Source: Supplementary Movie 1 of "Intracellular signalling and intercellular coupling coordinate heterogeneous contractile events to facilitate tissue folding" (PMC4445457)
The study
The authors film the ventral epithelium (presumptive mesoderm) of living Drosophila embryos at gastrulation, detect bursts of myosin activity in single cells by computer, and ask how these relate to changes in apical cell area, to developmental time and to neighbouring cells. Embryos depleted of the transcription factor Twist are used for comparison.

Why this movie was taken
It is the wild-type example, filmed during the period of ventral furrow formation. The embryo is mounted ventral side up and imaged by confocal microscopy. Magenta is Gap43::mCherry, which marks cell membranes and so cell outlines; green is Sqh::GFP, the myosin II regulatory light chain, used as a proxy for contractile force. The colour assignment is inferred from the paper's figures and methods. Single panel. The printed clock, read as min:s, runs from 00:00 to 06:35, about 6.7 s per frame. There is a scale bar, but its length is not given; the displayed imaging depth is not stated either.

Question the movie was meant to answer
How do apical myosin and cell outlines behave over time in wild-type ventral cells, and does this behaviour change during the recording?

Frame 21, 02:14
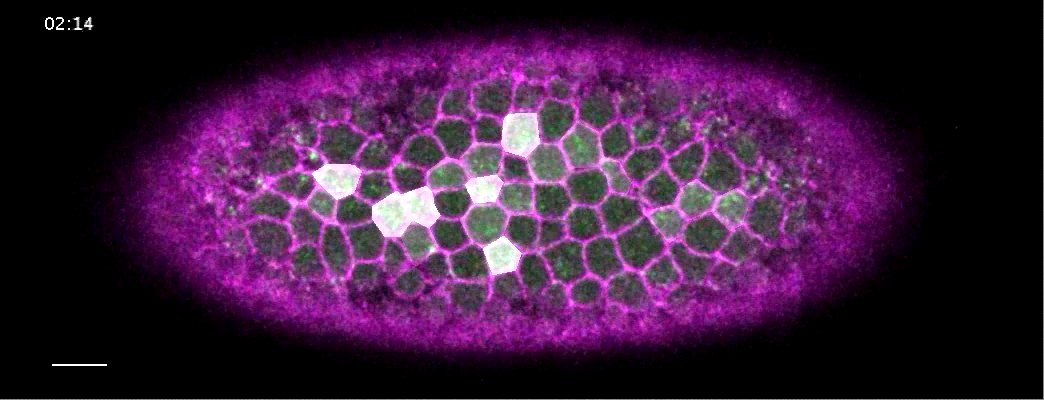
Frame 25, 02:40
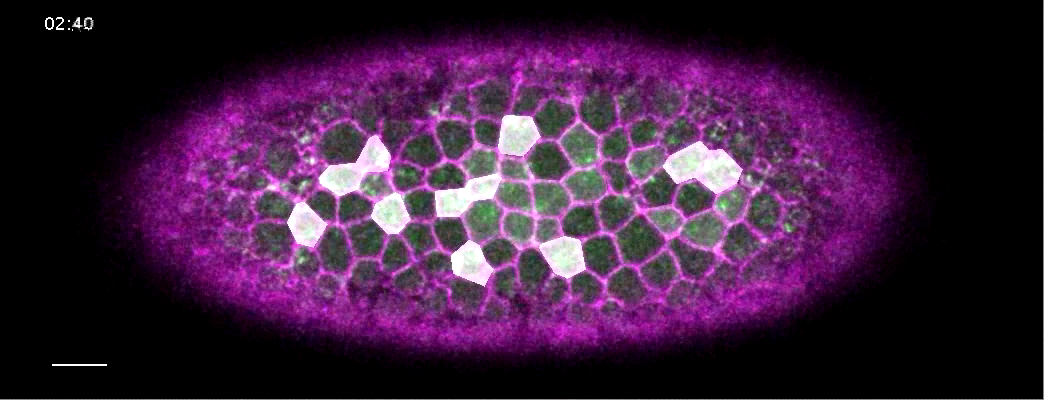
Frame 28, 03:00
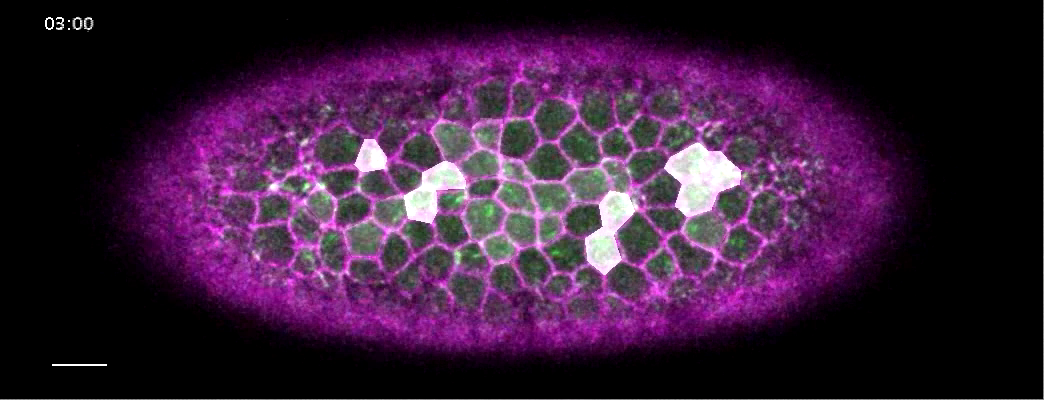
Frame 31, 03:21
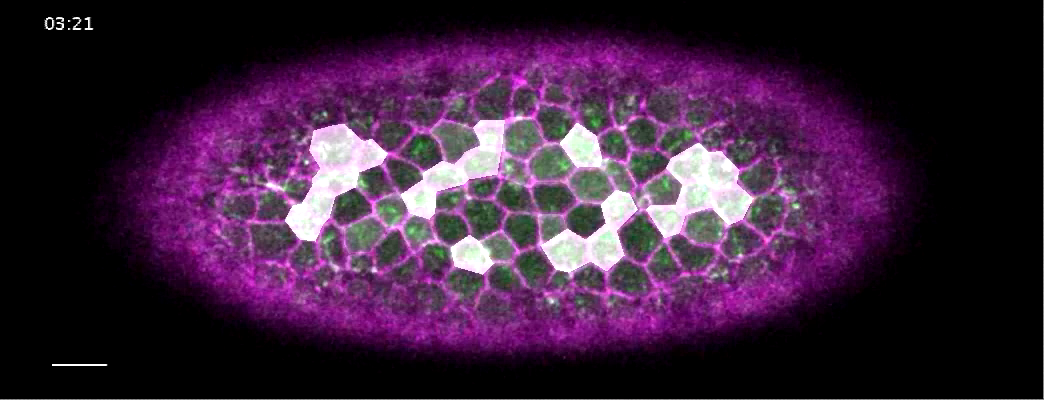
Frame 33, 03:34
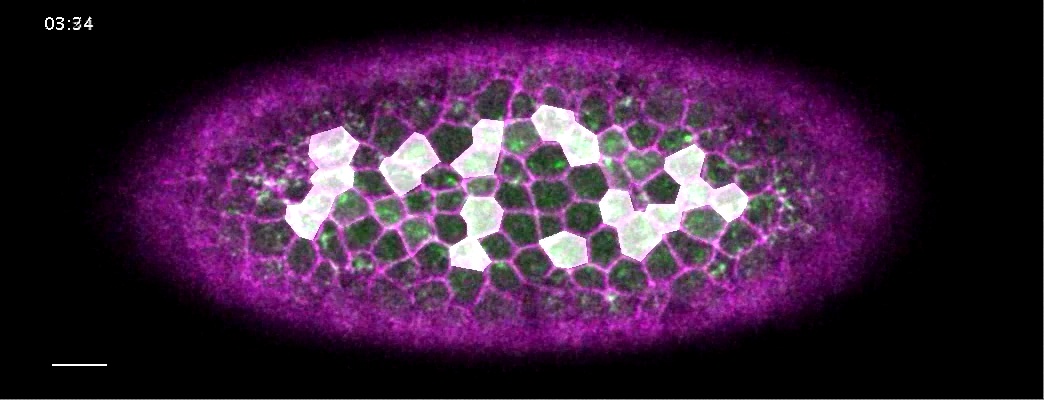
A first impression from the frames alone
Faintly filled bursts cluster in one central block while strong bursts occur around it; the same region later forms much of the strong patch. Seen: from about 02:20 to 03:07 several touching central cells are faintly filled together, many with small Sqh::GFP foci. Strongly filled cells sit beside the block and farther out. Much of this region is strongly filled by 04:54. The summary links faint fill to little lasting area loss. Inference: cells pulling at once against one another may fail to shrink, so neighbour activity could block constriction early and accompany it later. A maturation gradient in RhoA signalling, or lower myosin per burst, is an alternative. The notes treat fill class cell by cell and do not examine its clustering.

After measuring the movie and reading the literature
Patch of weak bursts fits chance grouping
In one fly embryo, a patch of up to 12-13 touching belly cells does carry non-lasting bursts at about 2:34-3:00, but shuffling burst types among the active cells often gives similar patches, and cells with more active neighbours did not shrink less.

Mesoderm cells fire myosin bursts, some followed by lasting apical shrinkage. The movie marks bursts with a strong or faint overlay. The first reader saw faint bursts clustered in a central block and proposed that cells pulling at once block one another. No neighbour was manipulated and only one wild-type embryo is available, so cause cannot be tested here.

I tracked 102 ventral cells and read 101 faint and 77 strong events. Median area after a faint event is 4% lower, after a strong event 19% lower (n=70 and 46). This is partly circular, since classes are defined by area response. Equating faint with unratcheted plus unconstricting is inferred; I found no key.

The block exists, once: 8-13 connected faint cells (12 at most after edge correction) in frames 24-28, about 2:34-3:00, not in frames 21-23. Faint cells touch more than random placement predicts, but that shows only that central cells were active. Shuffling labels among active cells at matched midline distance expects a largest block of 8.5 +/- 2.3 (p=0.11), or 9.9 +/- 1.7 with head-tail position also matched (p=0.19). Contacts give p=0.30 around the block and 0.74 over the movie. A planted tight block is always found, a looser one in 80% of trials, a very loose one in 40%. Against this reading, frames 27-28 show fewer faint-strong contacts than shuffled (17 vs 28, p=0.01) and frames 22-29 a borderline block (p=0.065-0.09); both windows follow the block, and frames 22-23 lean the other way. Strong events are not farther out, and later strong fill is not significantly commoner in the block (15 of 20 vs 13 of 23, p=0.34). The twi-RNAi movie shows no class clustering (p=0.71).

More active neighbours did not mean less shrinkage among 46 faint events (rho 0.06, p=0.67), nor in 72 events corrected for burst size and time (p=0.65); a narrower window leaned weakly towards blocking (rho 0.22-0.26, p 0.11-0.18). The source paper, with five embryos, finds no wild-type competition and no excess of neighbours around non-lasting pulses. It also reports the switch to lasting bursts. Burst strength is not measurable cleanly here: one measure differs (p=0.0016), another does not (p=0.22), and strong fills saturate.

What remains is ordinary: central cells become active together while most bursts are still of the early kind. A local weak round is not excluded.

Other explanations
1. Simultaneous neighbours block one another (about 5%). For: force-balance prediction (Fig. 6a). Against: neighbour count did not predict area loss in faint (n=46, rho 0.06, p=0.67) or strong events (n=26, rho -0.09, p=0.65), nor with burst size and time removed (n=72, rho 0.05, p=0.65). An earlier, narrower window leaned weakly towards blocking in faint events (n=39, rho 0.22, p=0.18; n=38, rho 0.26, p=0.11) but was not significant. Neighbour counts were alike (3.5 faint, 3.0 strong, p=0.37); that faint is not lower does not reproduce the paper's depletion around unratcheted pulses. The paper finds no wild-type competition in any amplitude bin.

2. Weaker myosin decides outcome cell by cell. Plausible as a partial cause of class, but it predicts no block. For: Fig. 2a, unconstricting pulses are weakest; overlay-corrected peak green 9.9 faint vs 17.7 strong, p=0.0016. Against: green-minus-magenta rise does not differ (10.5 vs 11.8, p=0.22), peak did not predict area loss (rho 0.04, p=0.75), and about 30% of strong-cell pixels saturate. Cannot be settled here.

3. Real local weak round or signalling gradient (about 10%). For: frames 27-28. Against: no centre-edge class difference, opposite trend in frames 22-23.

4. Overlay effect (about 5% as cause of the block). Class is assigned from area response, so 'faint means little loss' is built in; neighbouring areas are coupled, so neighbours could be classed alike. Not tested.

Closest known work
PMC4445457 (source, opened): same pulses, randomisation of neighbour number by class, and competition test; it does not test same-class neighbours. The authors had speculated that neighbours destabilise one another and now argue the reverse. PMC8284804 (opened, passages): clusters and chains of constricted cells before furrowing, compared with random and tension-feedback models, clearer for strong than weak constrictions; it scores shape, not myosin bursts without area loss. PMC7403717 (not opened, search text only): spectrin in ratcheting. Left as new: only the untested chance-level episode of adjoining faint bursts.

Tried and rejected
Myosin comparison assuming a blended fill gave a large class gap; dropped because noise inside faint fills is unchanged, so the fill is added, and strong fills saturate. Excess over random placement not taken as class clustering: it mixes 'active' with 'faint'. Frame-by-frame tests are not independent, so event-level shuffles were used. Frames after 41 left out of clustering tests (shrinking cells, rising myosin). Positive control: planted blocks.

